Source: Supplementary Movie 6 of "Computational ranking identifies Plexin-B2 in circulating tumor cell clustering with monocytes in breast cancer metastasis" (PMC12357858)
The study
The authors ask whether the transmembrane protein Plexin-B2 (PLXNB2) affects how breast cancer cells associate with each other and with blood cells, and whether this matters for metastasis. They lower or remove PLXNB2 in tumour cells and film them in suspension assays.

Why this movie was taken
It is the control of a three-movie set (Fig. 3f). Human triple-negative breast cancer cells, MDA-MB-468, were transfected with non-targeting control siRNA (siCon); the companion movies use two PLXNB2 siRNA treatments. For cell lines, the methods describe trypsinizing cells, resuspending them as single cells and plating 20,000 per well in 96-well plates coated with PolyHema, then monitoring in an IncuCyte live-cell imager for up to 24 h. The movie is a single greyscale transmitted-light panel with no fluorescent marker. The field is 1.70 x 1.27 mm; scale bar 300 µm. There are 9 frames; no clock is printed, and the frame interval and exact duration of this movie are not stated. No treatment label appears in the frames.

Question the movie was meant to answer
How does the arrangement of control cells in suspension change over time, if at all, and what are the size and number of any cell groups?

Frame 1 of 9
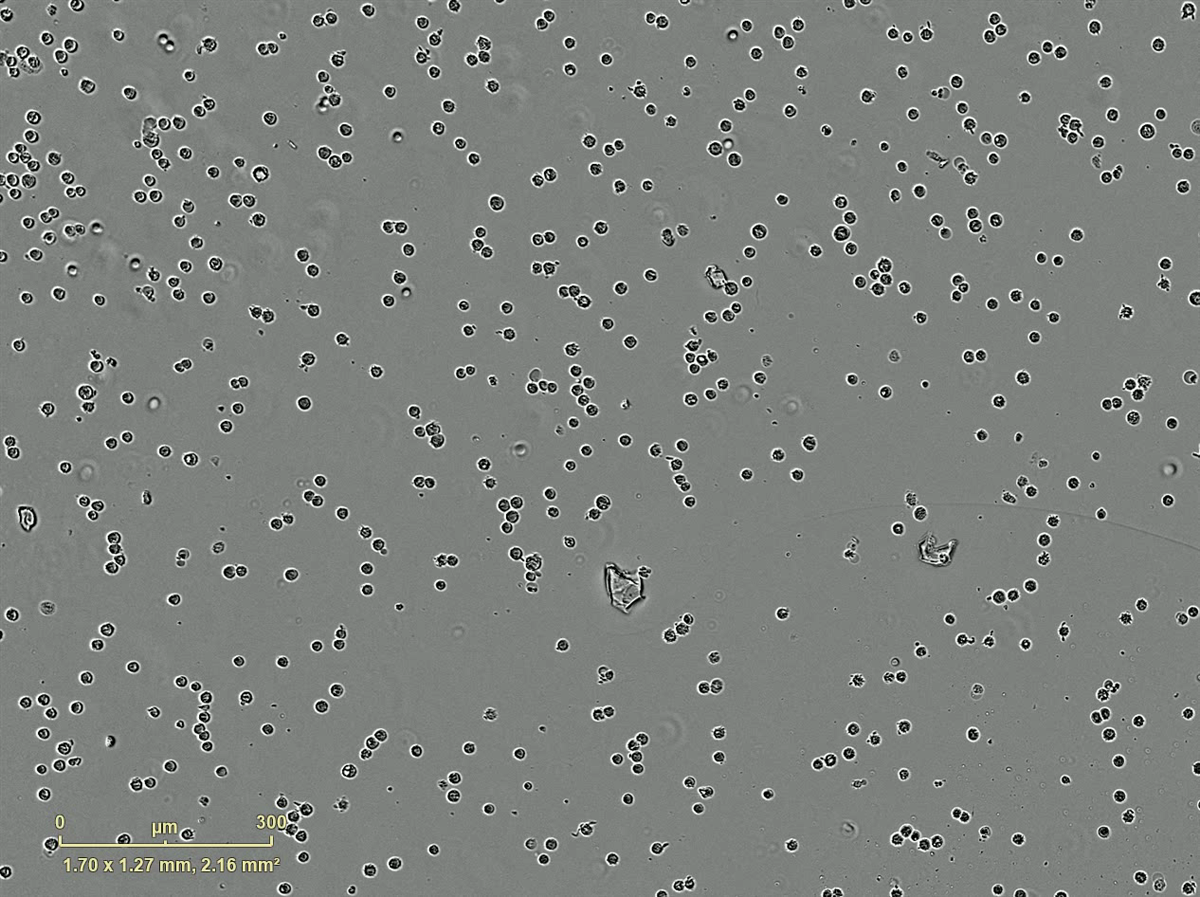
MDA-MB-468 cells have been stripped to single cells with trypsin and left on PolyHema, a coating that denies integrins a substrate, so their main available partners are one another. Cells settle, meet by drift or their own surface activity, and stay together only if surface receptors hold. In other work this line expresses E-cadherin [PMC5530912], and ICAM1 promotes clustering of another triple-negative line, MDA-MB-231, on the same coating [PMC8358026]; trypsin may have trimmed some such proteins, which cells would need to replace. Plexin-B2, a semaphorin receptor with a large extracellular domain, is the candidate regulator. Because these cells received non-targeting siRNA, they should keep it and give the baseline for association.

At this point the population is largely dispersed. About 500 round cells, roughly 15 µm across, lie in about one plane as singles, pairs and short chains or loose groups, mostly of three to five. Each cell keeps its own circular outline, with no flattened shared borders, so these contacts may be chance neighbours, incompletely separated cells or early adhesions; one frame cannot tell. None has spread, as expected without a substrate. Some cells carry blebs or ragged edges and small fragments lie nearby, probably reflecting stress or death from handling. A few defocused bodies may be cells still settling.

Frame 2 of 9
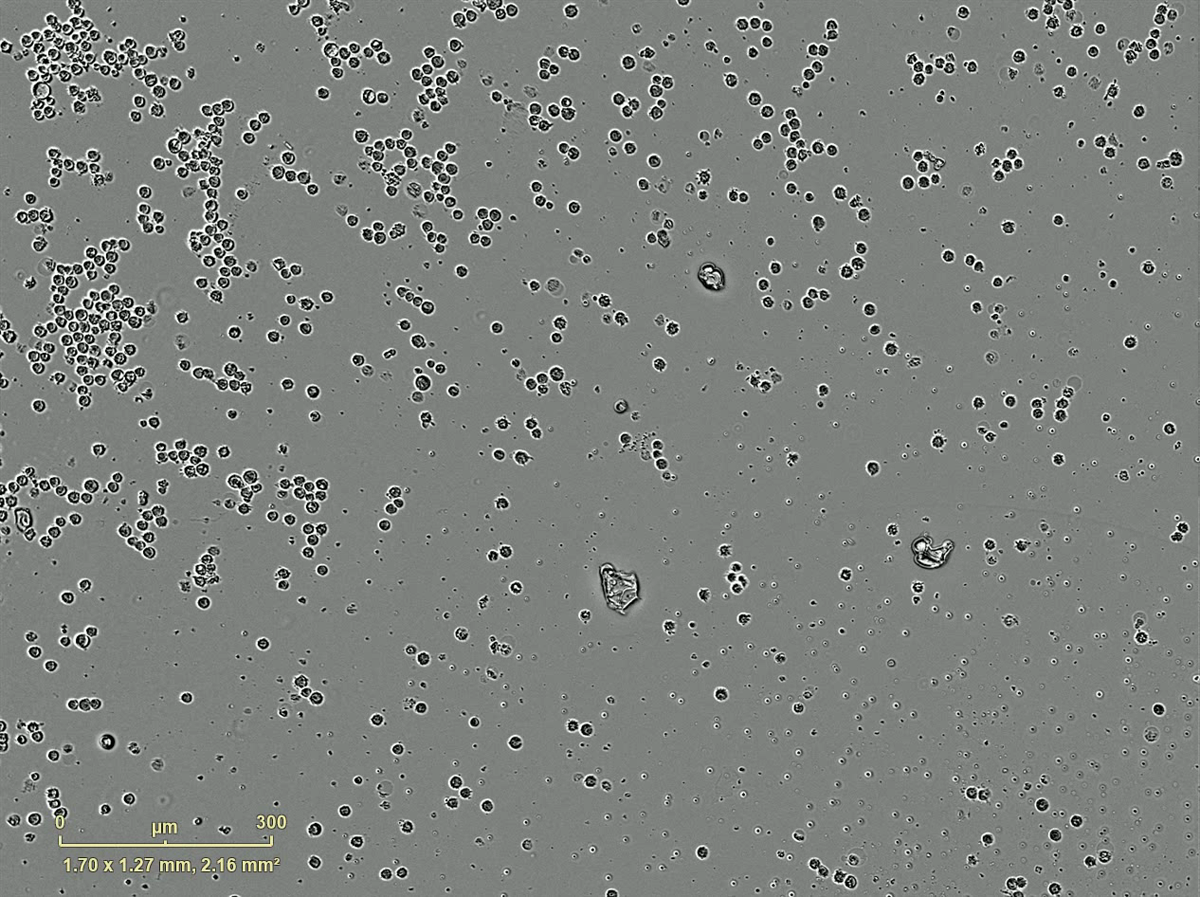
The cells are gathering into loose, one-cell-thick groups, mainly on one side of the field. There, scattered singles and pairs have given way to branched chains of 5-20 cells and an open raft of several dozen, while the opposite lower region has lost cells. Such a lopsided shift over hundreds of micrometres is probably passive drift, from fluid flow or a slope in the well, since cells without traction can hardly crawl that far. The large debris pieces stay put, so the field itself has not moved.

Drift raises the encounter rate; adhesion would decide which contacts last. The branching chains suggest that cells tend to stay where they first touch, but crowding alone could also produce the rafts. Cells remain round, with gaps and no flattened borders, so compaction has not begun. Ragged, pale cells and more small particles suggest that some cells are dying and shedding fragments, although the particles' origin is uncertain.

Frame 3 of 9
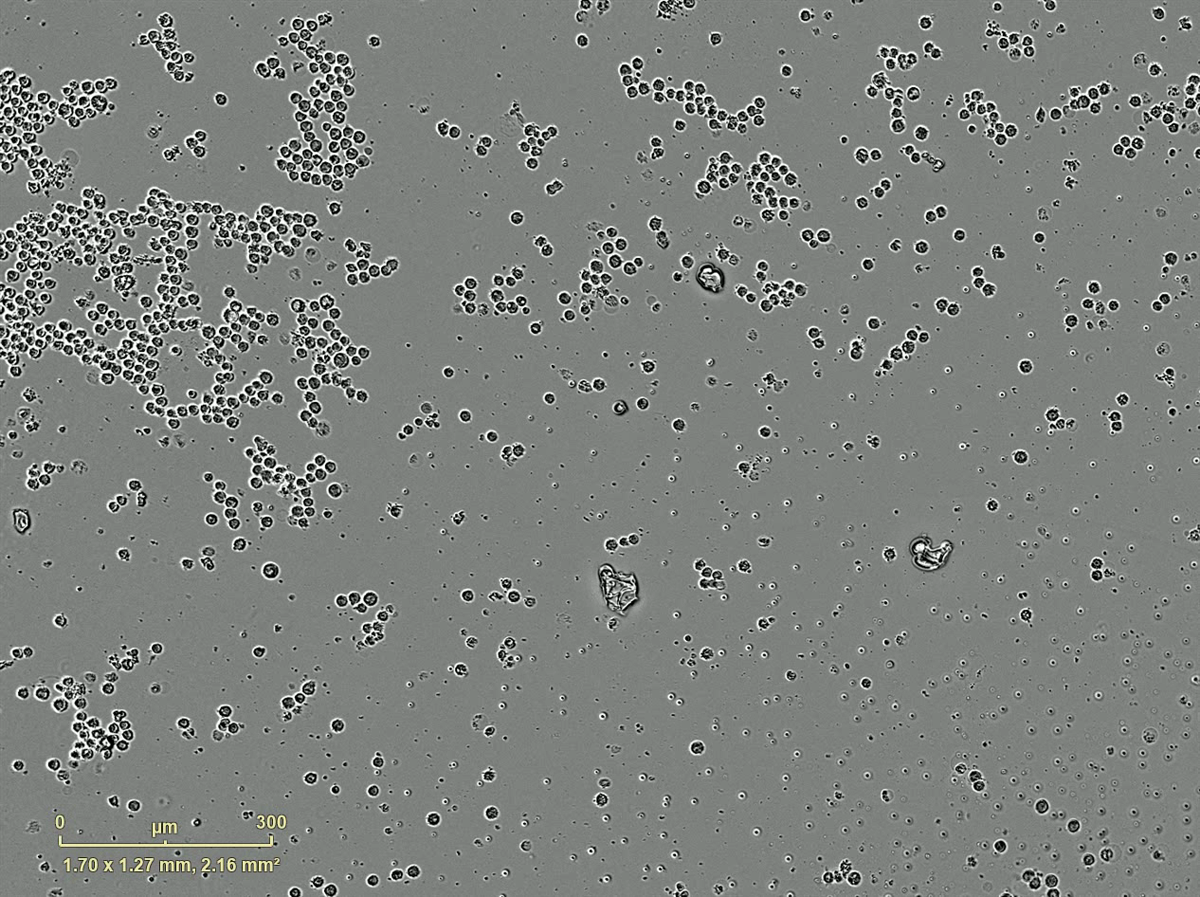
Small groups are now joining into larger ones. The separate chains and open raft have given way to a branched network of probably more than 200 cells that continues past the field edge, with a separate sheet of about 40 beside it and groups of roughly 10-30 elsewhere. Few singles remain around the network, so local cells have probably been swept in or captured, while the sparse lower region still holds mostly singles and pairs. Individual groups cannot be traced across this interval, so whole rafts docking is an inference.

The network's form strengthens the case for adhesion: bridges only one or two cells wide span cell-free holes, which freely sliding cells pushed together by drift would tend to fill. Contacts that hold where they form would preserve such gaps, perhaps through recovering surface receptors, though none is labelled here. Cells still keep round outlines within one layer, so they are associating without compacting. Ragged cells and fragments are caught within the groups, so dying cells or their debris are also being incorporated.

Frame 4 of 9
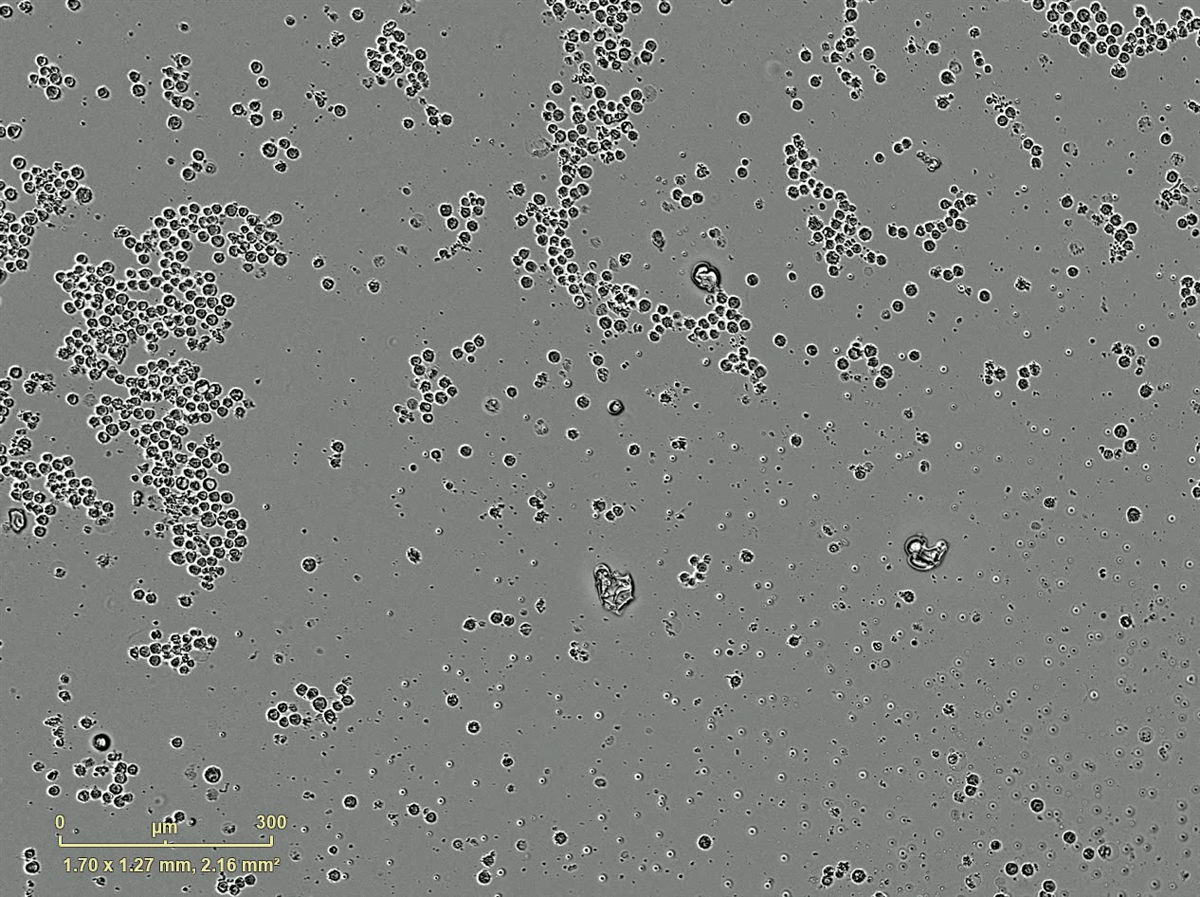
The cell groups are still being moved and reshaped, and the largest is packing more closely. In place of the open network stands a raft of roughly 200 cells, over 500 µm long, with fewer and smaller holes and cells nested almost hexagonally in places. A branching band of about 100 cells now runs down from the upper edge through the middle of the field. Whole groups have probably drifted, joined or broken, but they cannot be traced between frames, so some may have entered from outside.

The loss of most large holes weakens my earlier reading that contacts hold where they form. Contacts probably hold groups together yet let cells roll or swap neighbours, although flow pressing weakly attached cells together could look similar. Cells remain round and in one layer, so this is closer packing, without the flattened borders expected of compaction. Ragged cells and fragments remain lodged within the rafts, while the sparse lower region has formed few groups, consistent with encounters limiting assembly there.

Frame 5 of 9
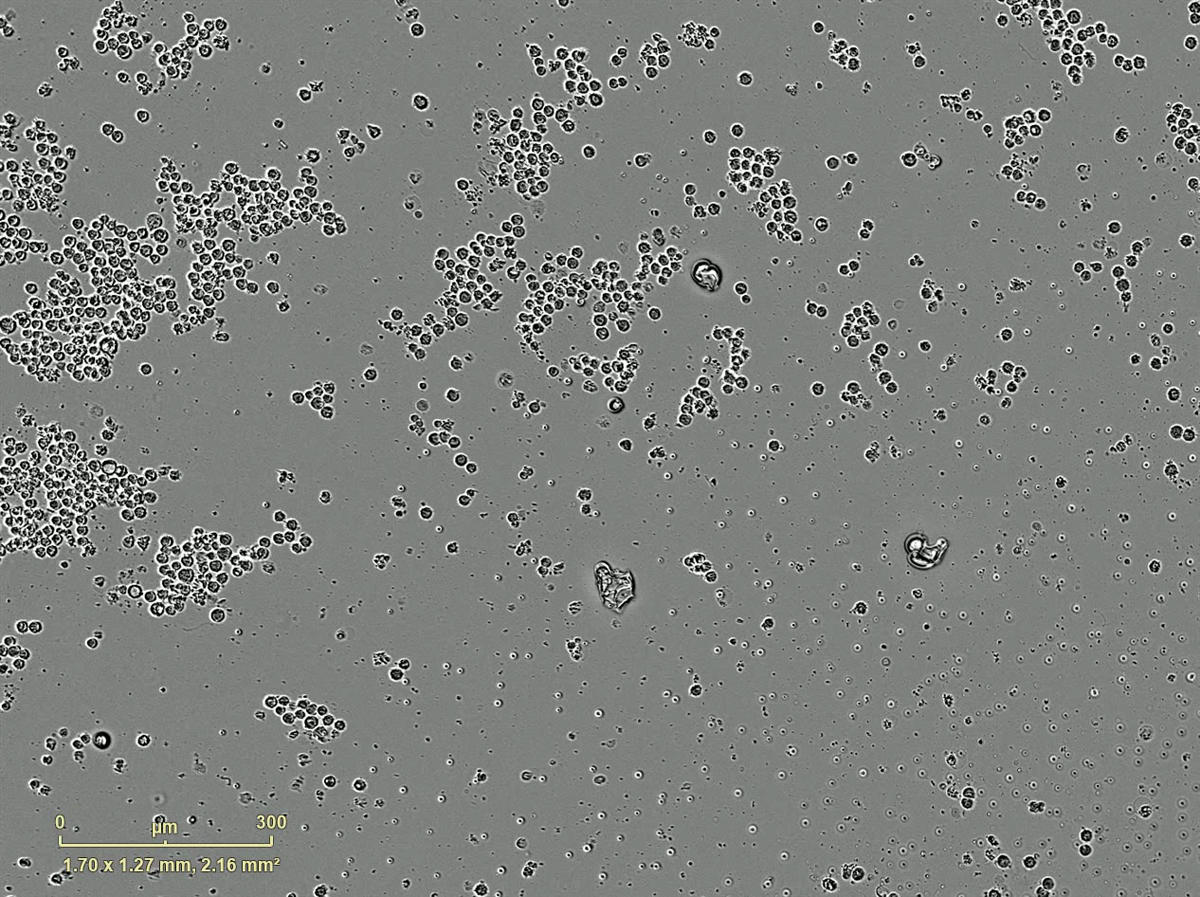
The groups are breaking up and regrouping as well as packing, so association still looks reversible at the scale of whole rafts. The long raft no longer stands as one piece: a clear gap now separates an upper, irregular raft of well over 100 cells from another of about 100 at the field edge, with a group of roughly 50 beside it. The branching band has likewise given way to denser patches of about 15-80 cells. Drift probably pulls narrow bridges apart while better-connected patches hold, though some cells may have crossed the field edge.

In the sparse lower region, a loose group of about 15 cells appears to have drawn into a tighter oval almost in place. That favours cells rolling into more contacts through adhesion over flow alone, although its identity is inferred. Cells remain round with mostly distinct borders, so compaction is still not evident. Ragged cells and fragments persist within the rafts.

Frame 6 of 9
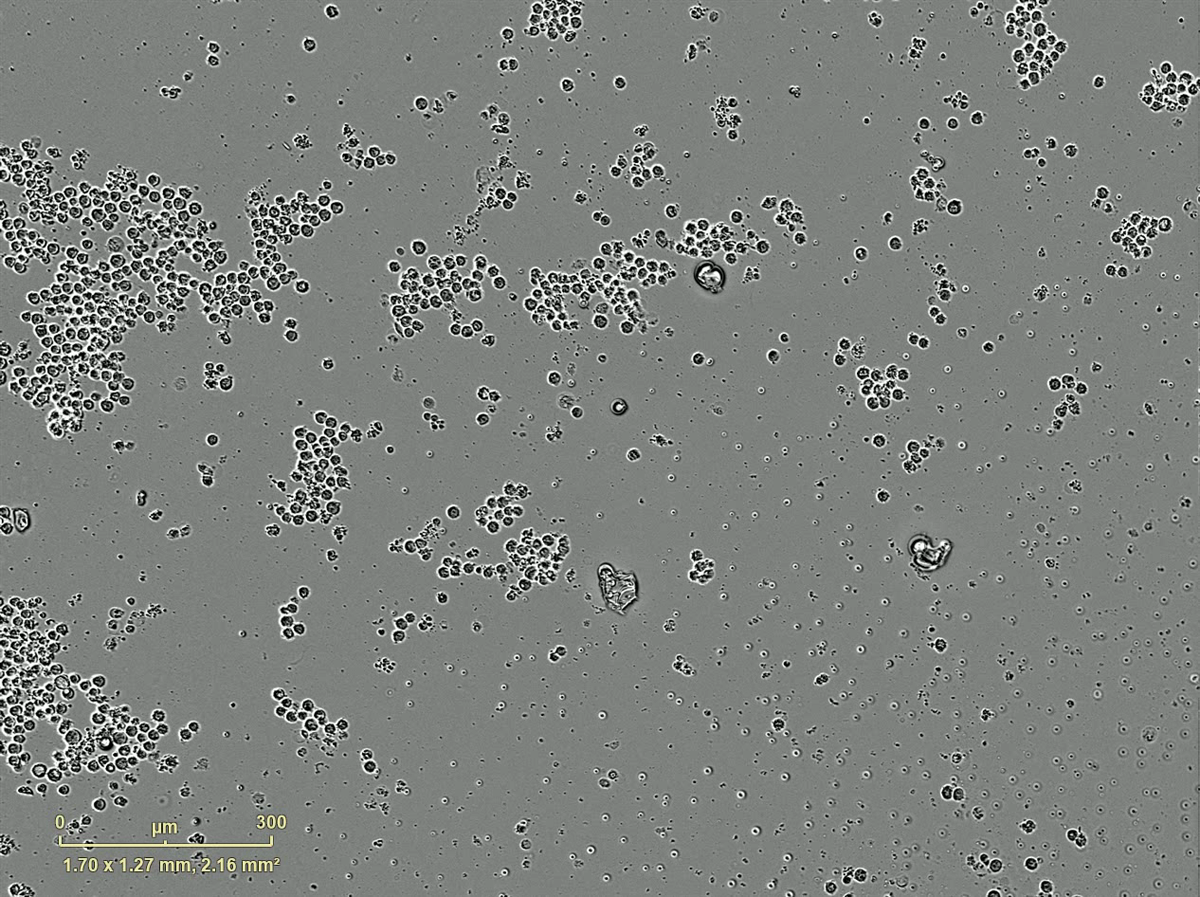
The cells are still being gathered by drift, and their rafts merge and part without maturing into compact clusters. At the field edge, a raft of about 100 cells now surrounds a stationary round body that stood almost alone before. It probably formed as the two rafts above drifted roughly 250 µm and joined. The upper raft, of around 250 cells, keeps a recognisable bent side arm, now tied in by a narrow bridge, so some contacts probably survive transport. Its main body still has open holes of much the same total area as before, so closer packing is not progressing steadily.

Between these rafts, the looser chains have been replaced by several compact patches of roughly 25-70 cells, with rounder groups of 10-20 farther away and fewer singles between them, as expected if adhesive cells roll into more contacts. The small oval in the sparse lower region gives the best evidence that contacts last. It has hardly moved, most of its smooth cells keep the same neighbours, and the whole group has only pivoted and stretched slightly, with an unchanged footprint of about 6,500 µm². Cells merely pressed together by flow would be less likely to stay so ordered. Most cells remain round in one layer; blurred outlines at one raft tip could be stacking or dying cells.

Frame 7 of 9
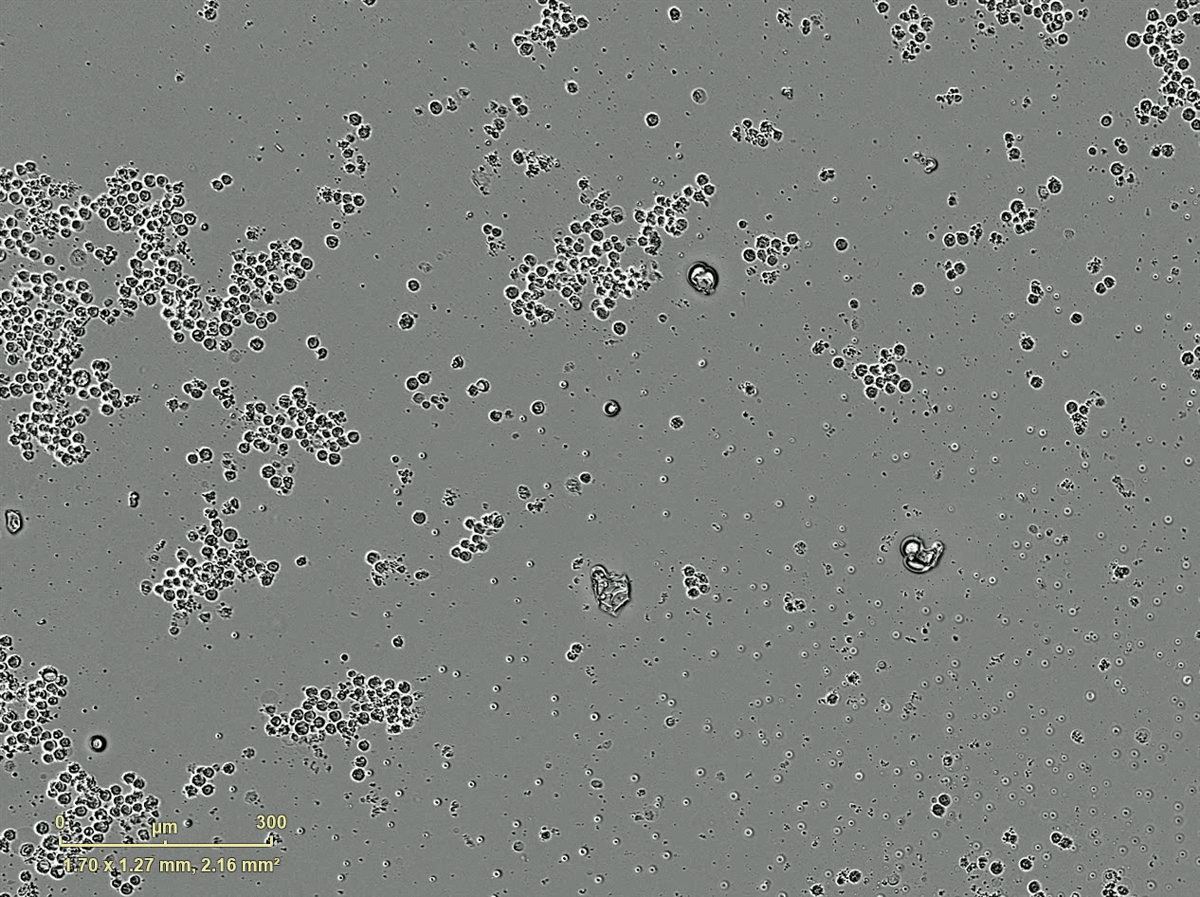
The rafts keep rearranging as drift carries them, with some connections surviving and others failing, so the cells seem weakly cohesive. The upper raft still has its bent arm, now a broad V, but clefts have opened between that arm and the main body, leaving only sparse links. This fits adhesion that holds within well-connected patches but gives way at narrow bridges, though flow and crowding could still explain part of it.

The raft that enclosed the stationary round body has moved off or split, leaving that body bare and separate groups beside it, so cells did not hold to it. Several groups of about 40-50 cells lie nearer the lower left than similar groups did before, suggesting shared drift, although their identities are inferred. One of them seems to have docked onto the small oval, which stayed where it was and is now part of a group of about 50. The central patch has also stayed within about 40 µm of its place while its side arm swung, so drift is not uniform across the field.

Cells remain round and essentially in one layer. The raft tip I thought might be stacking now shows mostly separate outlines, weakening that reading. Fragments and ragged cells persist within groups, and the sparse region away from the rafts has gained no large cluster.

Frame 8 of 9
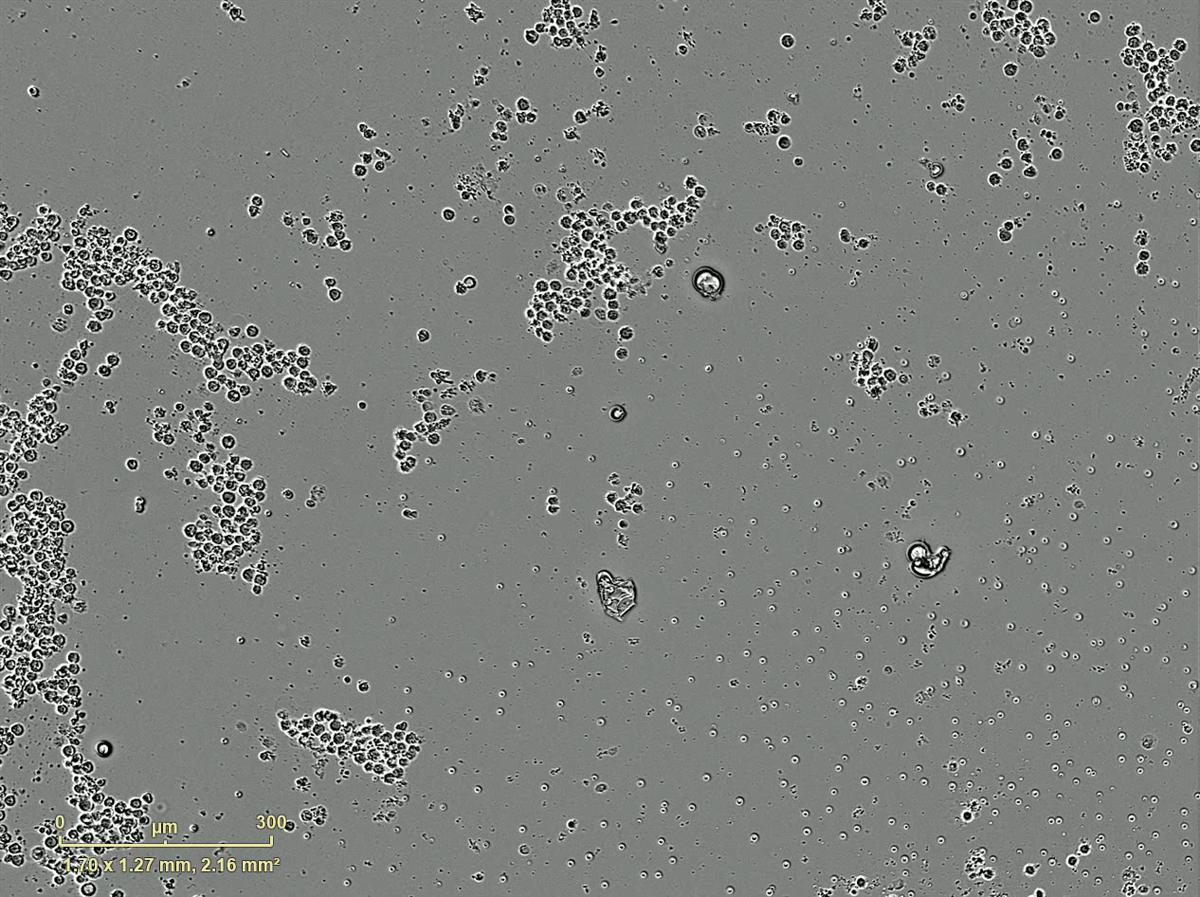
The rafts are still being carried and reshaped by drift, but some groups now keep a recognisable form, the clearest sign yet of modest cohesion. A central group of roughly 60-80 cells moves by only a few micrometres and keeps its side arm, although the gap beside that arm has widened, so its cells shift while most contacts hold. The lower group of about 50 has moved roughly 40 µm and pivoted by about 25° while staying in one piece, as expected of cells that are mechanically linked. It has also lost some of its indentation, perhaps through local rolling.

At the field edge, rearrangement is greater. The broad V has been replaced by an oblique band of about 100 cells, possibly the V straightened. A separate long raft of about 90 cells now lies along the edge where there was open ground, reaching toward the stationary round body without covering it. The largest connected group has thus fallen from over 200 cells to about 100, although the field edge cuts some groups. These identities are inferred.

Cells remain round and essentially in one layer, so large association still has not become compaction, but in the edge rafts many outlines are now obscured by granular, ragged cells, probably dying. The sparse region away from the rafts remains without large clusters.

